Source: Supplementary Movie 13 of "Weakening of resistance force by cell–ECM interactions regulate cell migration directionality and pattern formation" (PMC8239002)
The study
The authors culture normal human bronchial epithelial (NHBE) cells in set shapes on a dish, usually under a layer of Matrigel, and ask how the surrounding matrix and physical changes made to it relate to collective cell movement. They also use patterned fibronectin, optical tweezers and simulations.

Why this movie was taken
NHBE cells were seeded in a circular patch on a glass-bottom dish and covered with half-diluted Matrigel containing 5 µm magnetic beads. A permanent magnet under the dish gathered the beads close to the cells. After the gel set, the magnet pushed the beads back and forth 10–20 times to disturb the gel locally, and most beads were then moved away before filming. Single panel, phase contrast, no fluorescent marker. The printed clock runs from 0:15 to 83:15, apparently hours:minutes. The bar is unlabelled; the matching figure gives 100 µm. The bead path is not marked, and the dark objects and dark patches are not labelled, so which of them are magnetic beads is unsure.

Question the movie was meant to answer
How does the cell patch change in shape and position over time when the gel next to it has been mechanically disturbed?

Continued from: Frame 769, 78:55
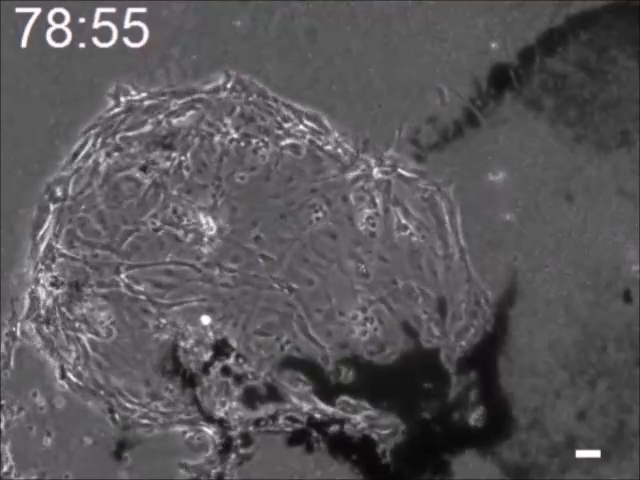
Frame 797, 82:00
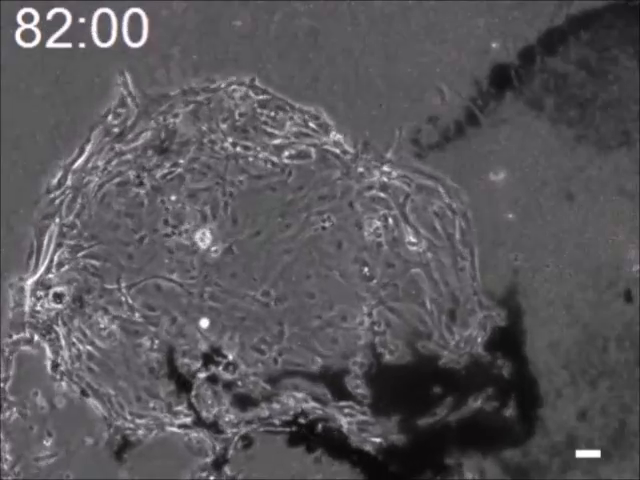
The sheet keeps drifting toward the dark material, at about 14 µm/h, and pushes at the disturbed-gel corner again along newly aligned cells. Between the fold-side hub and the corner, cells drew into long parallel files by about 81:05, then a small knob pushed into the dark rim, whose lower part was displaced outward by roughly 100 µm. Because most of the sheet shares this motion, the push probably reflects coordinated traction across the tissue. The hub itself grew more diffuse, so it may not be driving it.

In the dark mass, the thin strand withdrew by about 80:25, so my claim that it was rebuilding the partition was premature. A body farther inward elongated and joined the tissue by 81:05, forming a column that cuts the wedge-side arm from the main mass. Scattered bodies became oblique spindles, supporting live cells aligning within the material.

At the rear, cells re-formed a radiating focus beside a taut marginal cable, so the anchor persists despite my "letting go". Its interior file largely broke up after 81:05, while the intact-gel peak above grew a narrow prong of about 80 µm.

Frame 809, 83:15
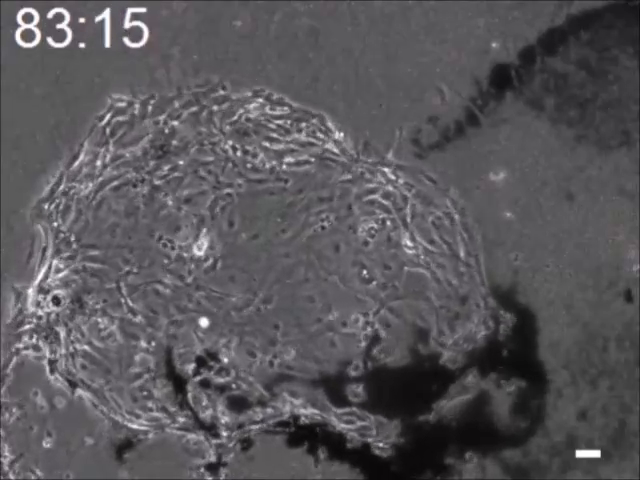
The sheet is redistributing its push: its corner knob breaks contact while cells spread deeper in the dark material. By 82:55 dark material lay between the knob and the tissue edge, and only a ragged cluster remained in the rim. The knob's junctions probably gave way, though loose material could have covered the link. The coordinated push I described there was therefore brief, and the outer rim gained only about 30-40 µm.

Inside the mass, the oblique spindles broadened from 82:25 into a fan bordering a clearing roughly 150 µm wide, probably by spreading and sweeping material aside. The neighbouring column split, leaving rounded bodies surrounded by dark material, so that partition failed again.

Along the intact gel, the prong retracted by about 100 µm after 82:25 into a blunt shoulder, while the radiating rear focus kept its hold. The movie thus ends with repeated work at the disturbed corner but reversible pushes elsewhere too; one patch cannot establish guidance by the disturbed gel.

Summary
The patch behaves as a cohesive sheet that streams as a body and repeatedly turns around; its cells probably pull on glass and gel through integrins and share actomyosin tension through junctions. From a disc about 1.2 mm wide at 0:15, cells flowed toward the disturbed gel at roughly 14 µm/h, crowding there as the rear flank emptied, and refilled that flank by 15:15. From about 18:00 to 34:00 the tissue flowed back toward its rear and the intact gel, at up to 20 µm/h, while the outer disturbed-side edge held. After 36:00 the rear turned first, so opposed streams circulated and split the sheet into two lobes, which rejoined by 55:30. Between 47:20 and 53:45 the whole sheet moved into the dark material at 16-25 µm/h, and by 57:30 the disturbed-side corner had made its largest later advance. The tissue then drifted toward the intact gel (60:00-71:00), refilling that margin, and back toward the dark material after 76:00. By 83:15 the patch was about 1.9 mm long, with broad, flat interior cells and crowded, elongated cells along much of the margin.

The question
The movie answers this partly. Comparing 0:15 with 83:15, the disturbed-side edge advanced by roughly 550-600 µm, whereas the other margins gained only about 50-200 µm; most of this asymmetry was present by 57:30. The tissue did not follow the remaining fold chain but advanced below it, toward the dark material. The cause remains open. This movie has no bead-only or undisturbed control, cells on that side started sparser, and the bead path is unmarked. Another movie of the study is a useful comparison: a disc under undisturbed Matrigel also streamed to one side, hollowed its opposite flank and reversed within about a day. By 82 h it too had one dominant outgrowth, about two-thirds of its starting diameter long, though narrower than the broad front here. Polarity, reversal and lasting asymmetry therefore need no disturbed gel. What it could add is direction and breadth, which needs repeated patches.

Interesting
First, the whole sheet swings back and forth, with turns near 17:00, 36:00, 60:00 and 75:00. In mammary organoids in collagen, such back-and-forth collective motion strains the matrix enough to remodel it permanently (PMC8115695). Here each swing may likewise loosen gel until the edge keeps its gain. Confidence: high for the reversals, low for the ratchet. Test with embedded fluorescent tracers, before and after blebbistatin.

Second, cells rework the dark material: its outer edge moved several hundred µm as they entered it (57:30, 71:20, 83:15). They may be hauling matrix with beads, which would change their own path. Confidence: high for displacement, moderate for cell force. Test with labelled laminin and beads.

Third, radiating foci form, fade and re-form, including at the rear by 82:00. They could be contractile hubs or debris that cells adhere to. Confidence: low for mechanism. Test with traction microscopy, myosin and viability reporters, and laser cuts.

Fourth, central cells become broad and flat while marginal cells stay crowded and elongated (47:20 onward). Stretching, altered cell state or thinning could explain this. Confidence: high for the pattern, low for cause. Test with nuclear tracking, confocal height maps, and YAP and keratin staining.

